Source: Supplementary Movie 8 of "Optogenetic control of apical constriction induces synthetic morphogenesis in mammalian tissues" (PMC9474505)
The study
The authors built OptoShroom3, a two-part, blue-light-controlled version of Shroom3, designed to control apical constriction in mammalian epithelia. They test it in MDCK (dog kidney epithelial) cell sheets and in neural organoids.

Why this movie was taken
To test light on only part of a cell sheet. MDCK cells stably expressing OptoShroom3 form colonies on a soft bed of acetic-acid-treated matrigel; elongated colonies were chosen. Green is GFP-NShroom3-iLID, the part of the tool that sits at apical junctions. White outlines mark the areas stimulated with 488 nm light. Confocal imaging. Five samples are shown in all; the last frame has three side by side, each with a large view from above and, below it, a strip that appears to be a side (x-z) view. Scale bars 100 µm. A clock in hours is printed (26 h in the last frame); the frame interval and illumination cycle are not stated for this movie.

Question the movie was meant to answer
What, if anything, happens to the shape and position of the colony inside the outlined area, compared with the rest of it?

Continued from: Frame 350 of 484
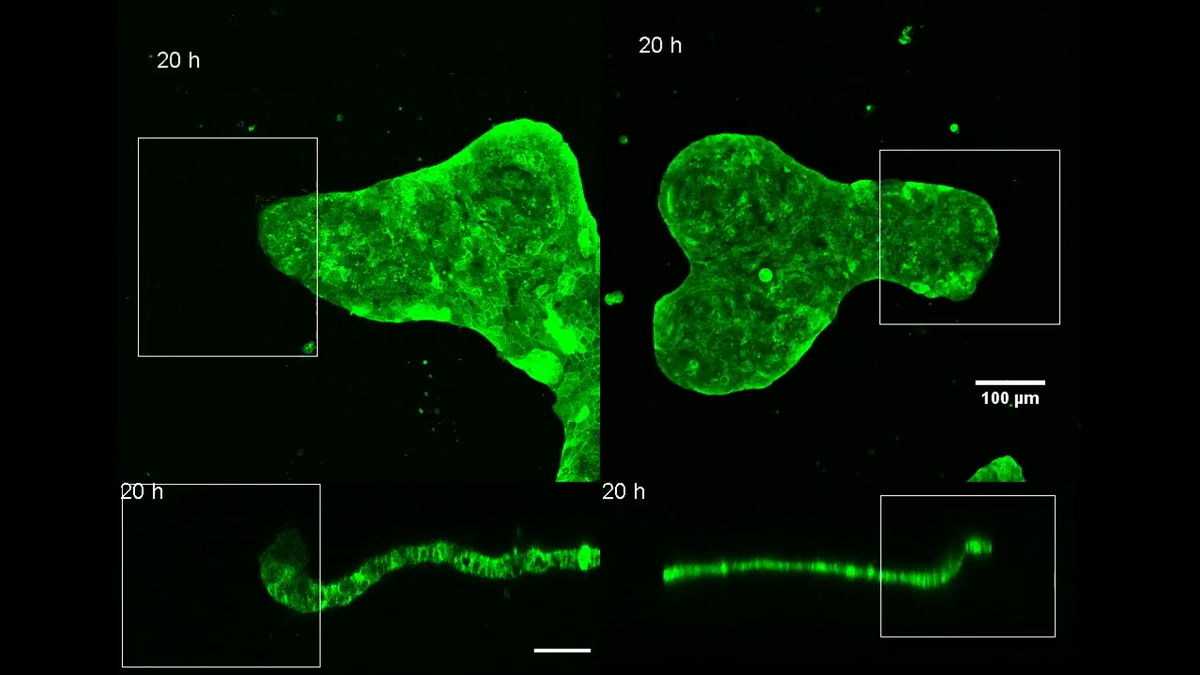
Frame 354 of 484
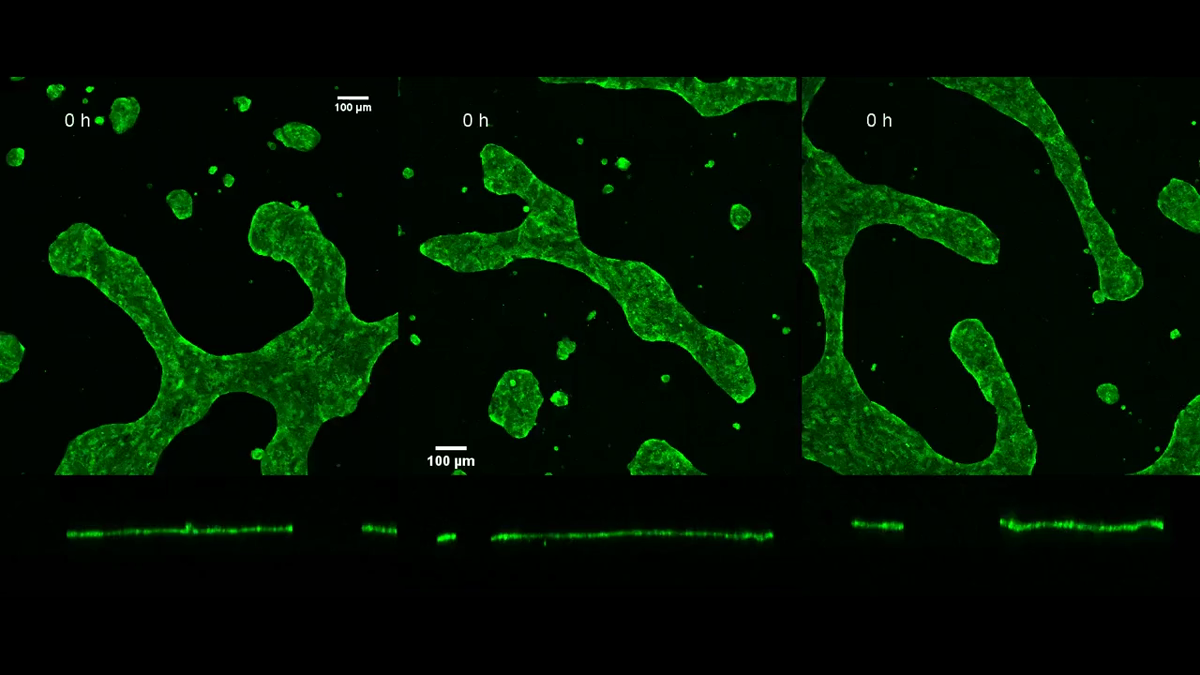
The earlier colonies have not recovered; these are three different MDCK colonies at the printed 0 h, which finally offer a test independent of the replays. Each sheet extends elongated arms ending in rounded or tapered free tips, joined by smooth inward curves that suggest a margin already under tension. NShroom3-iLID is present throughout all three, though single junctions are harder to resolve at this lower magnification.

The side views are thin and close to level, with no hook. The first two samples are a cleaner baseline than the earlier colonies, whose lit tips already stepped or arched upward, so curling there would be harder to blame on a pre-lifted edge. The third is less clean, because one end of its section already tilts slightly upward.

No stimulated area is outlined yet. Most of these networks have several free tips, so unlit arms can serve as controls within the same tissue, while the separate small islands can reveal drift or general shrinkage. Contraction cannot be judged yet.

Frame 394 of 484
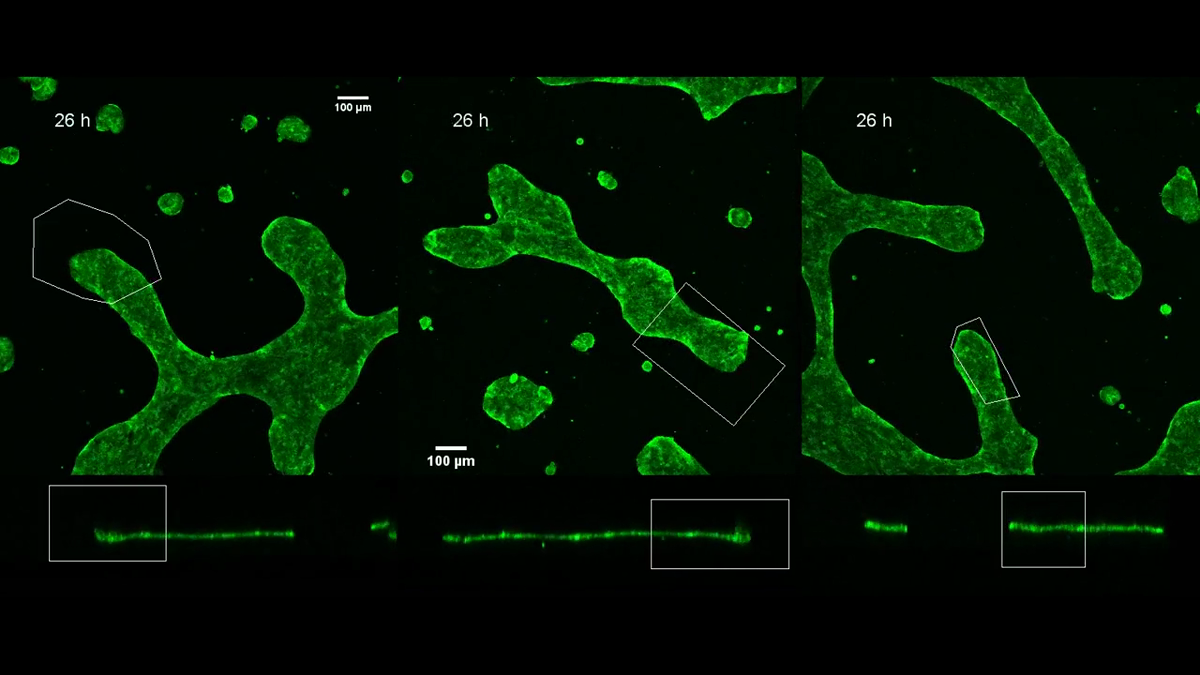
The new colonies retract at their lit ends over 26 h but fold much less than the first two, so local contraction gets mixed support. The second colony responds best: its tip changes little by 4 h, when the outlines appear, then draws back roughly 100 µm, its taper becoming blunt, while the side view shows a small upturned bump at the margin from about 12–16 h. The first colony's tip withdraws a similar distance, but it had already moved about 20 µm before its outline appeared; its edge thickens with only a slight lift.

The third lit tip reverses. It pulls back about 30 µm by 8 h, then advances to about its original reach by 14 h, pushing out a pointed corner as its raised edge flattens, and finally withdraws about 30 µm again. Cells probably regained a hold and spread against the contraction.

Unlit tissue is far from still. The first colony's other arm shortens by about 65 µm, the second's upper prong by about 65 µm as the fork fills in, and an unlit arm in the third by at least as much as its lit tip. Ordinary margin tension therefore explains part of the retraction; stray activation or transmitted pull may add to it.

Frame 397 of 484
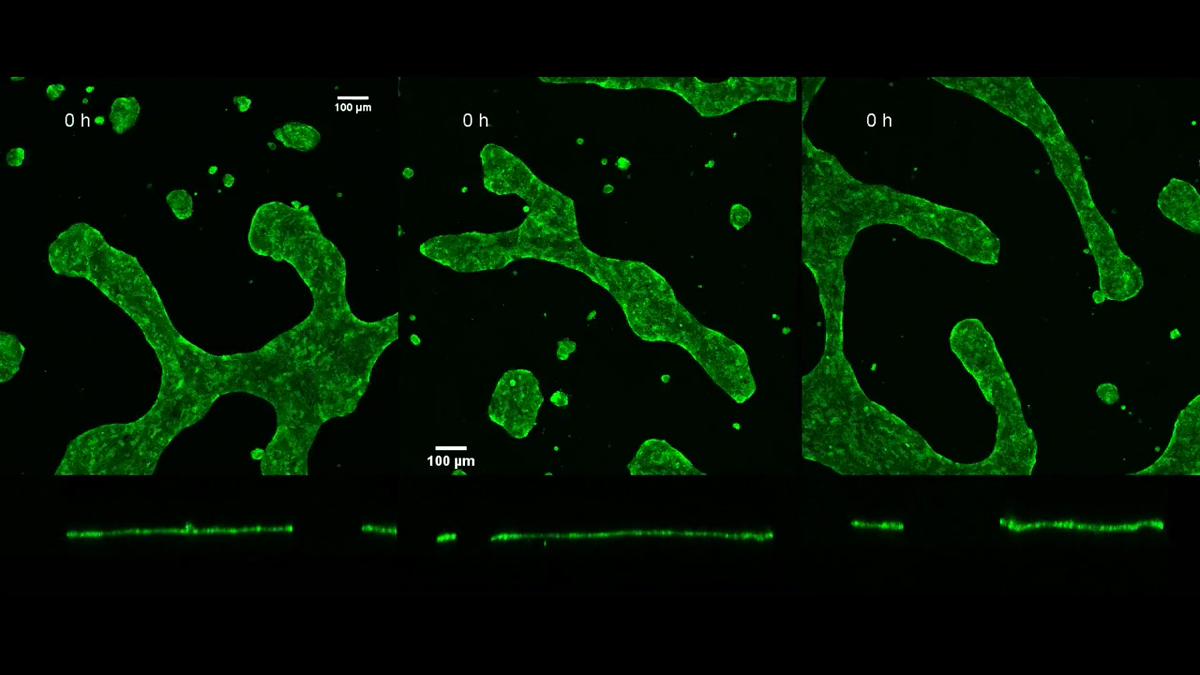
The colonies did not relax. The clock returns to 0 h because the same recording starts again, so this is no test of dark reversal and adds no independent sample.

Seeing 0 and 26 h back to back strengthens the case that tissue moved rather than the field. Beside the second colony, an isolated island hardly shifts while the lit tip differs by about 100 µm; islands near the first colony shift, if anything, away from the direction its tip retracts.

The second colony's unlit fork also remodels: its side view changes from two separated pieces to a nearly continuous sheet as cells close the notch. Tension along the concave margin, perhaps helped by spreading cells, would do this without light. The fork covers almost the same area in both states, so its upper prong shortens mostly by reshaping. The third colony's lit edge starts slightly raised and ends flat, the opposite of curling. Retraction alone is therefore weak evidence for OptoShroom3 here; the second colony's small upturned margin and the first's thickened edge are more specific signs of apical contraction.

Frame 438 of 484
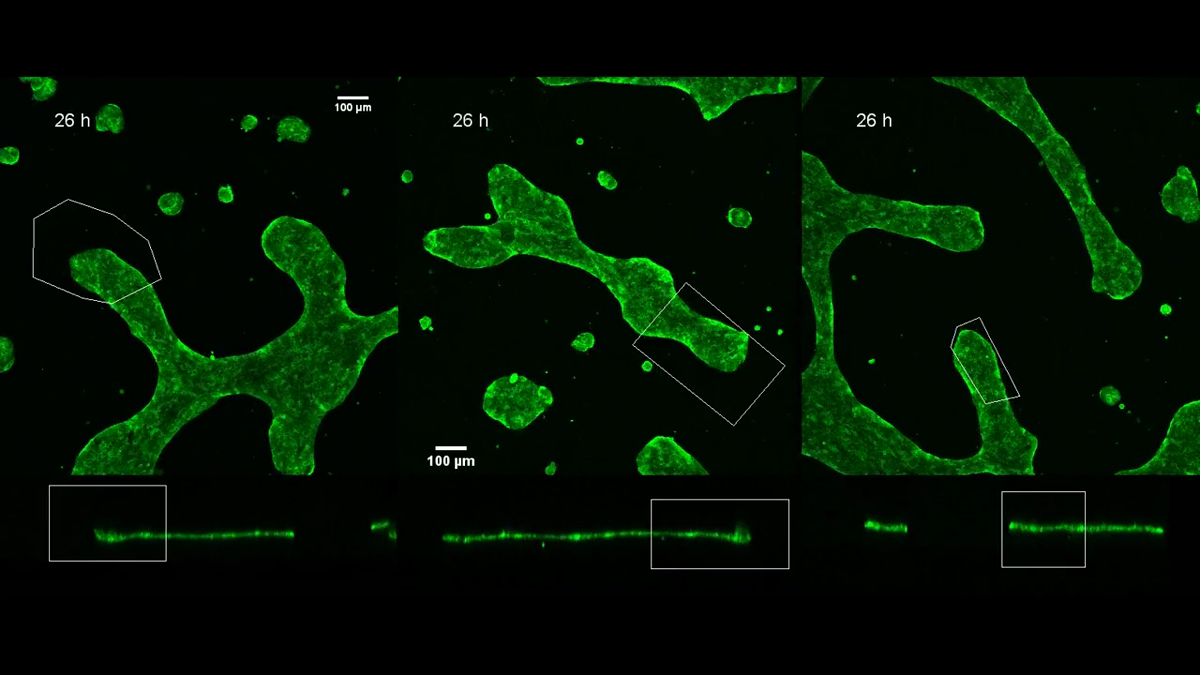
The second colony's lit tip remodels unevenly as this same recording replays, so the sequence gains detail without independent support. After little change at 4 h, the tip shortens slightly by 8 h and loses its taper by 12–16 h. Its far lower margin then keeps withdrawing while the upper corner hardly shifts. By 26 h, NShroom3-iLID signal is concentrated at that end and the side view shows an upright ridge there. Contracting cells are probably bunching and folding against a holdout adhesion; thicker tissue could brighten the signal without more tool being recruited. The unlit shoulder beside the outline becomes a sharp corner at 20 h and then blunts, perhaps because another holdout resists transmitted pull before yielding.

In the first colony, a separate unlit section already has a raised step by about 4–8 h and keeps it to 26 h, so the slight lift at the lit edge cannot be credited to light alone. The third lit edge, raised until about 10 h, flattens between 10 and 14 h just as its tip re-advances, as if the margin spread back onto the bed under continuing stimulation.

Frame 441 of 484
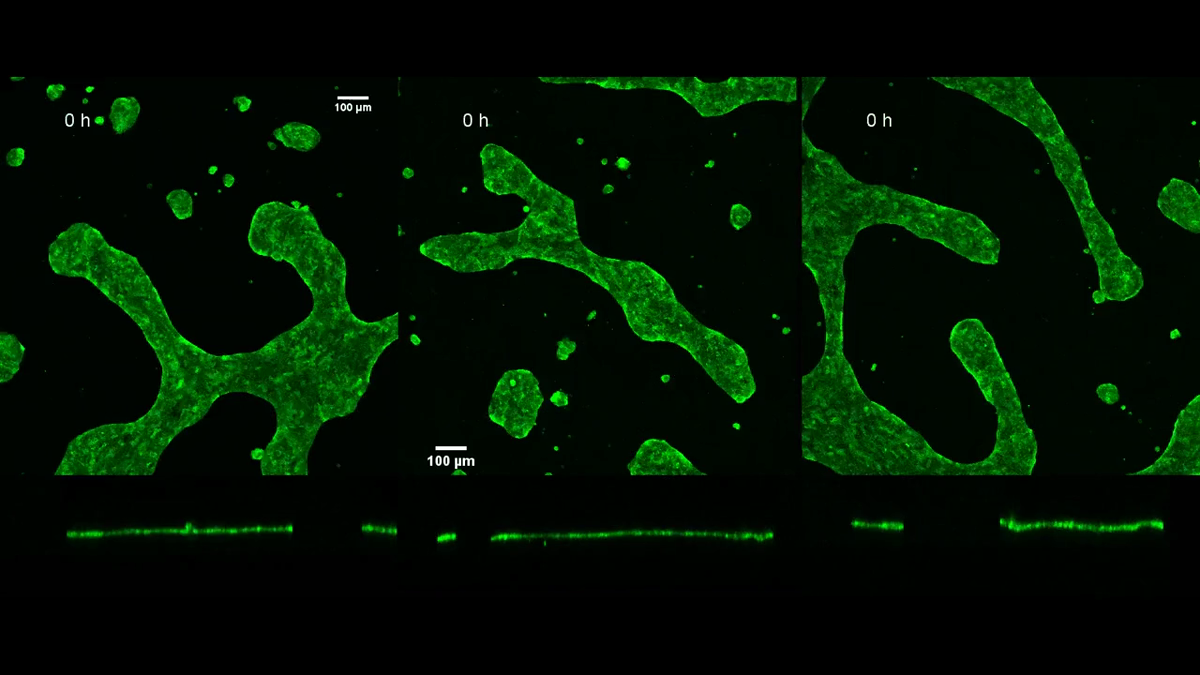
The colonies did not recover: the same recording restarts at 0 h, so this tests neither dark reversal nor another sample.

Setting the two states side by side shows that the second colony's lit arm compacts. It is roughly 100 µm shorter at 26 h but about as wide, so the lit arm covers about a fifth less of the bed; simple reshaping would have widened it. Taller, apically constricted cells and the upturned margin could account for the lost area, though cell loss could contribute. Shrinkage is not confined to lit tissue: the large island beside it, counted with the small neighbour it joins, loses a little under a tenth, and two islands near the first colony lose about a fifth to a quarter. Within the first colony the lit end loses about twice the share of its area that the unlit arm does. Light therefore seems to add to a general compaction.

Ordinary margin tension still acts in the dark: a separate unlit colony above the second turns a rounded bulge into a point, probably around a persistent adhesion. Margin sharpening is therefore not specific to OptoShroom3, nor does the unlit shoulder's sharp corner need transmitted pull.

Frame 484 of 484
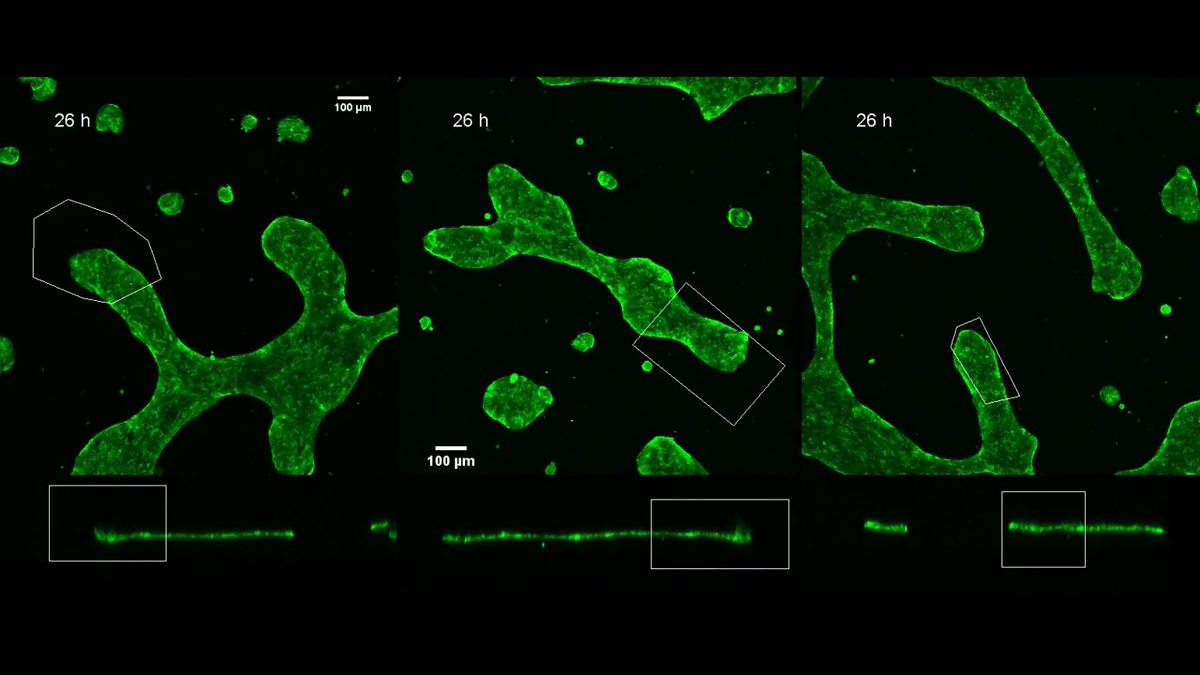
The lit tips withdraw again because this is the same recording, so it refines timing without adding evidence. In the second colony, the unlit shoulder keeps its sharp corner at 22 h and blunts by 24 h. That late yielding, after hours of holding, fits a margin under tension giving way at a persistent adhesion. The raised NShroom3-iLID signal at the lit end now peaks just inside the margin, suggesting a ridge of bunched cells more than a free-edge hook. The first colony's tip retreats gradually and slows after 18 h, probably as adhesion catches up with contraction. The third tip again withdraws, re-advances between 10 and 14 h and withdraws once more.

Across five colonies, one lit tip retracts and coils into a hook, one retracts and raises its edge steeply, one retracts with a small fold, one retracts with only equivocal lifting, and one shows no lasting response beyond its unlit arm. OptoShroom3 can therefore probably drive local retraction and bending, but adhesion, starting shape and tool level likely set the outcome. Without colonies that lack the tool or a dark recovery period, retraction alone cannot prove the mechanism.

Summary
MDCK sheets balance actomyosin tension, carried between cells by junctions, against adhesion to soft matrigel. Blue light should make junctional NShroom3-iLID capture its partner, recruiting Rho kinase and tightening apices; the movie shows only the first half and the tissue's response.

In the first pair, both lit tips already stepped or arched upward at 0 h. The first retracted slowly for about 6 h, fastest from 8 to 14 h, and by 20 h had moved roughly 200 µm (taking its bar as 100 µm) and curled into a hook. The second did not move until its outline appeared at 4 h, then withdrew about 70 µm by 20 h as its edge rose.

Over 26 h, three flatter colonies responded less. Two lit tips retracted roughly 100 µm, one with a small upturned margin and one with equivocal lifting. The third withdrew about 30 µm by 8 h, re-advanced by 14 h as its edge flattened, and withdrew again. Some unlit arms also shortened. Returns to 0 h are replays, not relaxation.

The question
Partly answered. Lit ends usually retract further than unlit tissue, and some bend upward toward the apical side. Frames 285 and 347 show this best: the first colony forms a hook and the second raises its edge, while their unlit lobes move much less. Frames 354 and 394 extend the test to three colonies: two lit tips retract clearly, only one with a convincing small fold, and the third's retreats no more than an unlit arm. Local retraction is well supported, coiling less consistently. In the study's whole-colony recordings the control colony stays flat for 24 h while a stimulated one loses over half its projected area, which favours light as the cause; another stays folded for 12 h after stimulation ends. Pre-lifted edges, unlit shortening and the lack of lit colonies without the tool still leave OptoShroom3's specific share of the local effect unproven here.

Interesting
1. The first colony's sheet dips deeply behind its hook while the unlit stretch beyond the outline rises only slightly (frame 347), yet that stretch shortens by about a sixth, against about a third inside the outline. Contracting apices may press the hinge into the bed and pull on unlit neighbours. The shape is clear, the cause moderately likely; tracking beads in the matrigel and cutting the sheet at the outline would test it.

2. Retraction lags by hours, then accelerates in the first colony. The matrigel may have to yield, or adhesions peel, before the sheet folds. I am moderately sure, because half of iLID recruitment takes about 5 s in another tool [PMC10393062], and specks beside the lit arm are drawn along late; imaging myosin, focal adhesions and partner recruitment while varying matrigel stiffness would separate the steps.

3. Unlit arms shorten, an unlit shoulder holds a sharp corner through 22 h before blunting by 24 h, and a lit tip re-advances between 10 and 14 h (frames 394 and 484). Margin tension and spreading may compete with light-driven contraction at each adhesion, though stray activation or transmitted pull could contribute. The movements are clear, their cause uncertain; dark colonies, cells lacking the partner and laser cuts would distinguish these.

